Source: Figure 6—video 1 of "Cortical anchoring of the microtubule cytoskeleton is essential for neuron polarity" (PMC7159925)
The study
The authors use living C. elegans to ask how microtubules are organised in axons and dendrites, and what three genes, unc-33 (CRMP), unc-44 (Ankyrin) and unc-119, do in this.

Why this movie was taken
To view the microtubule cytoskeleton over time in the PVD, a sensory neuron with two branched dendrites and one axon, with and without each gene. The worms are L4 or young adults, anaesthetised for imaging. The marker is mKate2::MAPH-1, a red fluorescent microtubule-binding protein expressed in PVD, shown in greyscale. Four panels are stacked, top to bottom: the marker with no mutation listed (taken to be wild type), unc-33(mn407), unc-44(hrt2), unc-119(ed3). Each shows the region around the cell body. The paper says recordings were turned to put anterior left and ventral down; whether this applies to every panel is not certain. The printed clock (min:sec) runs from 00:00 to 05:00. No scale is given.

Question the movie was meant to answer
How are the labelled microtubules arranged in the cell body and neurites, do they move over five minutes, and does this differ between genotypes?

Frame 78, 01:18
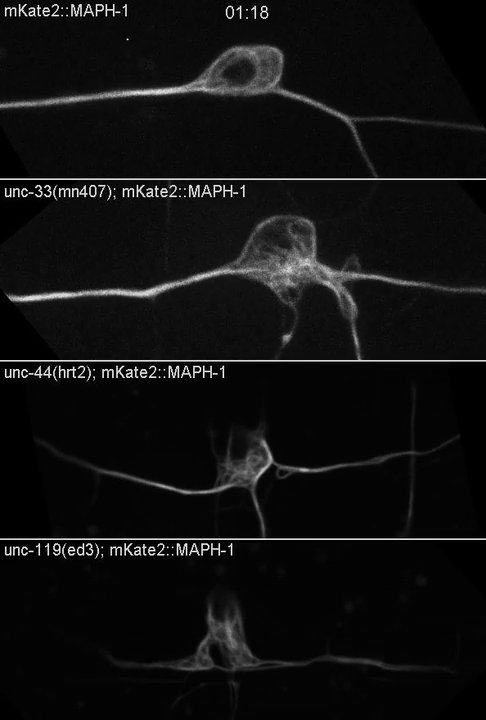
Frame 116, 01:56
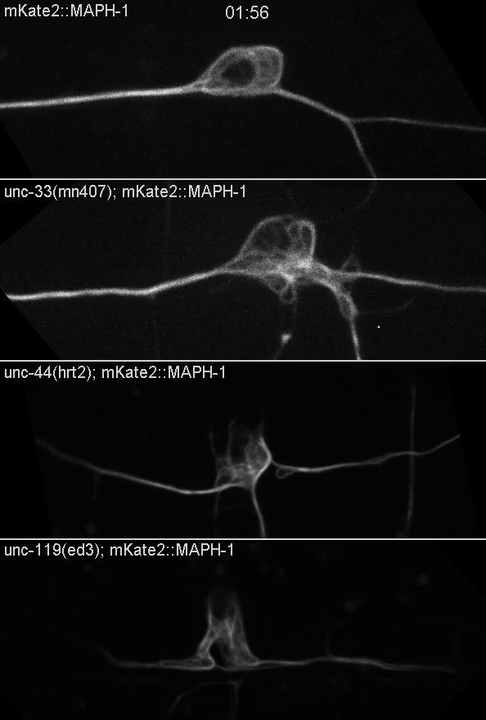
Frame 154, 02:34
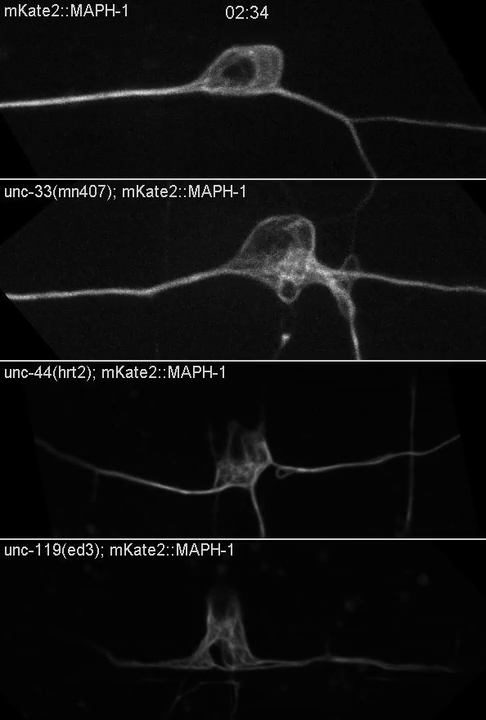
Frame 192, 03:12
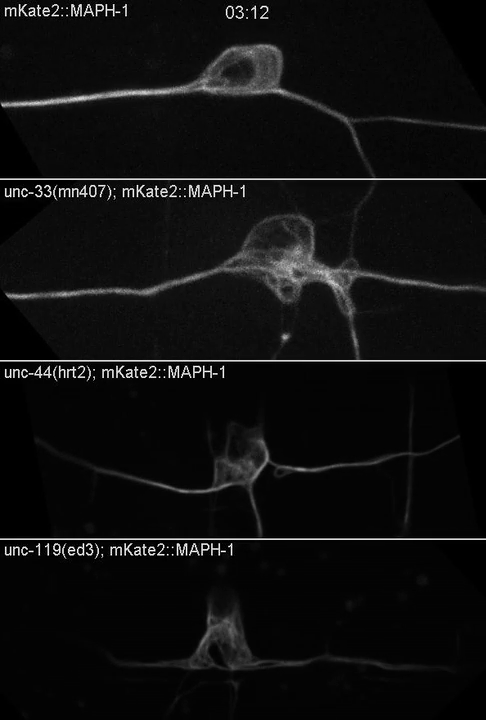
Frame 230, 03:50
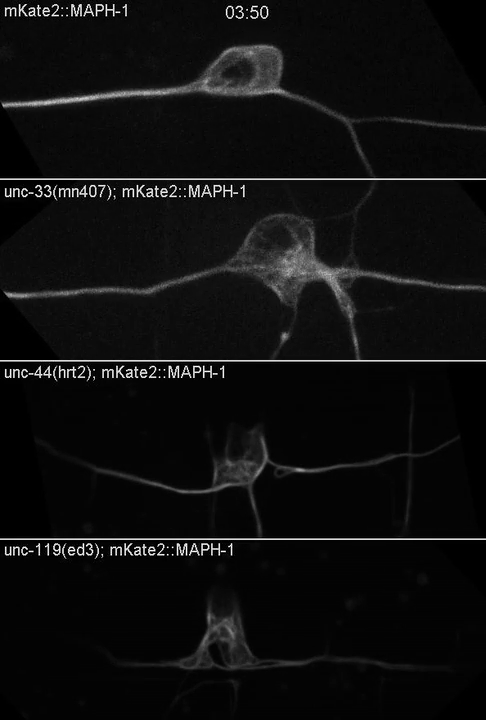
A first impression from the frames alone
One pocket keeps making microtubule rings, as if filaments repeatedly load, buckle and release. Rings or rounded loops appear in the same pocket near 01:20, 01:38, 01:56 (paired), 02:34, 03:12, 04:16 and 04:28, with blurred or pointed states between them. Microtubules are stiff, so tight rings need sustained force, confinement or lattice change. Return to one site suggests that filaments pushed toward a narrow exit buckle, relax and are loaded again, rather than bending at random. Motor driving is inferred; a coil moving through focus could mimic part of the cycle.

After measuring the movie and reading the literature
Microtubule rings keep refilling one neuron corner
In the one filmed worm nerve cell lacking UNC-33, microtubules often form a ring in one corner of the cell body where a side branch leaves, and the ring comes and goes for five minutes without a regular beat; why it bends there is untested.

PVD neurons normally hold their microtubules still. Losing UNC-33, UNC-44 or UNC-119 lets kinesin-1 slide them along neurites. The question was whether one corner of an unc-33 cell body, at the base of a thin process, makes rings by repeated loading, buckling and release.

Two limits come first. This is one unc-33 cell, and no listed movie shows another unc-33 soma with this marker. There is also no depth information, membrane label or soma film without kinesin-1, so mechanism cannot be tested.

The rings are there. Across 151 distinct images at 2 s, a ring score finds one in the pocket in 62-73%, depending on bleaching correction and ring size allowed. Clear rings appear at f79-83, f91-101, f107-131 (paired) and f155-199, separated by blurred or pointed states. The single wild-type cell has no ring site.

The pocket is favoured, but not uniquely. For small rings it leads the best of 134 other soma windows by 68% to 14%. Allowing larger rings narrows this to 73% against 40% at the upper right of the soma. A loop beside another branch of the same cell scores 38%, and a site in the unc-44 cell equals the pocket at 62%.

A repeated cycle is not supported. Changes have no period (p=0.71), and ring score and pocket signal do not follow signal in the exiting process. One episode lasts 68 s. Averaged images keep a ring in f155-221 and after f223, so much of the later structure stands still, while earlier rings shift. Many late loops follow the cell edge; an attempt to measure which rims were free of the edge failed its own check.

Bending of freed filaments in a confined corner remains the best account. Photoactivated tubulin bends at a junction in one unc-44 cell. Yet a coil tipping locally through focus, wall lining or an organelle could each contribute. The pushing force is open too: neurite sliding needs kinesin-1, but plus ends in unc-33 dendrites also grow faster and farther.

The authors already report more mobility in the cell body and 'microtubule buckling at branchpoints' from this movie. Micrometre-scale loops of kinesin-driven microtubules are known in vitro, as are curled microtubules in axons lacking regulators. What is added is a description of ring recurrence at one site in one cell. Volume imaging of many unc-33 and unc-33; unc-116 somata would show whether the corner matters.

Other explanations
1. Longer-lived coil moving or tilting locally through focus (about 20%). For: f103 and f183 blur and the ring returns in almost the same place in 2-4 s; the f155-221 average keeps a ring; imaging mode of this movie is not stated. Against: bead, right-branch and soma-top sharpness do not track the score (rho 0.04-0.15, p>0.09), which excludes only a general focus shift; number and shape change (one ring, two rings, strand).
2. Microtubules lining the pocket wall (about 10% as the main cause; larger share after f235). For: late loops follow the edge, and the late averaged image is ring-like. Against: early rings look separate from the edge by eye. My edge-distance test could not decide: it called 101 of 105 ring images free, including late loops that visibly hug the edge.
3. Organelle excluding microtubules (about 10%). For: dark round centre at one place. Against: one-to-two rings and straight strands in the same space. No marker.
4. Plus-end growth, rather than sliding, pushing filaments into the corner (included as an alternative force, not separable here). For: in dendrites, unc-33 plus ends grow faster and farther than WT (p<0.0001 each). Not measured in the soma.
5. Random mesh gaps (<5%). Against: most soma windows score near 0. For: larger radii find a second site at 40%.
6. MAPH-1 overexpression: the WT cell with the marker has no rings; interaction with the mutation is untested.

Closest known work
Nearest: PMC7159925 (source; opened by passages and figures): same movie, buckling at branchpoints and kinesin-1-dependent neurite sliding. Left as new: only the recurrence and lifetime of ring shapes in one soma pocket of one cell.
PMC6842214 (opened by passages): curled microtubules in axons lacking Shot and other regulators; gliding-assay loops of about 1-3 um diameter, often lasting over 5 min. Differs: axons and in vitro.
PMC9719553 (opened by passages): pinned microtubules on kinesin-1 bend and spiral in vitro.
PMC13159159 (opened by passages): kinesin-driven buckling in vitro; says buckling is frequent in cells.
PMC7904166 (opened by passages): unc-33 loss reduces and disperses kinesin-1-associated bundles in the PVD soma; no live loops in passages read.
PMC3846809 (opened by passages): looped microtubules in axon swellings.
PMC4739764 (opened, no match for buckl/loop/bend): abstract reports kinesin-1 sliding in fly neurons.

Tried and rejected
Hole filling missed visible rings with small rim gaps; occupancy from it is not used. A first ring score returned nothing. Cycle test, focus link and pocket-process exchange: all negative. Edge-distance test for free rims failed its own check, because it also called edge-hugging late loops free. Wider radii reduced the pocket's lead from about 5-fold to under 2-fold. Drift of about 4-5 px, with a step of about 3 px between f211 and f241, stays within the search window.

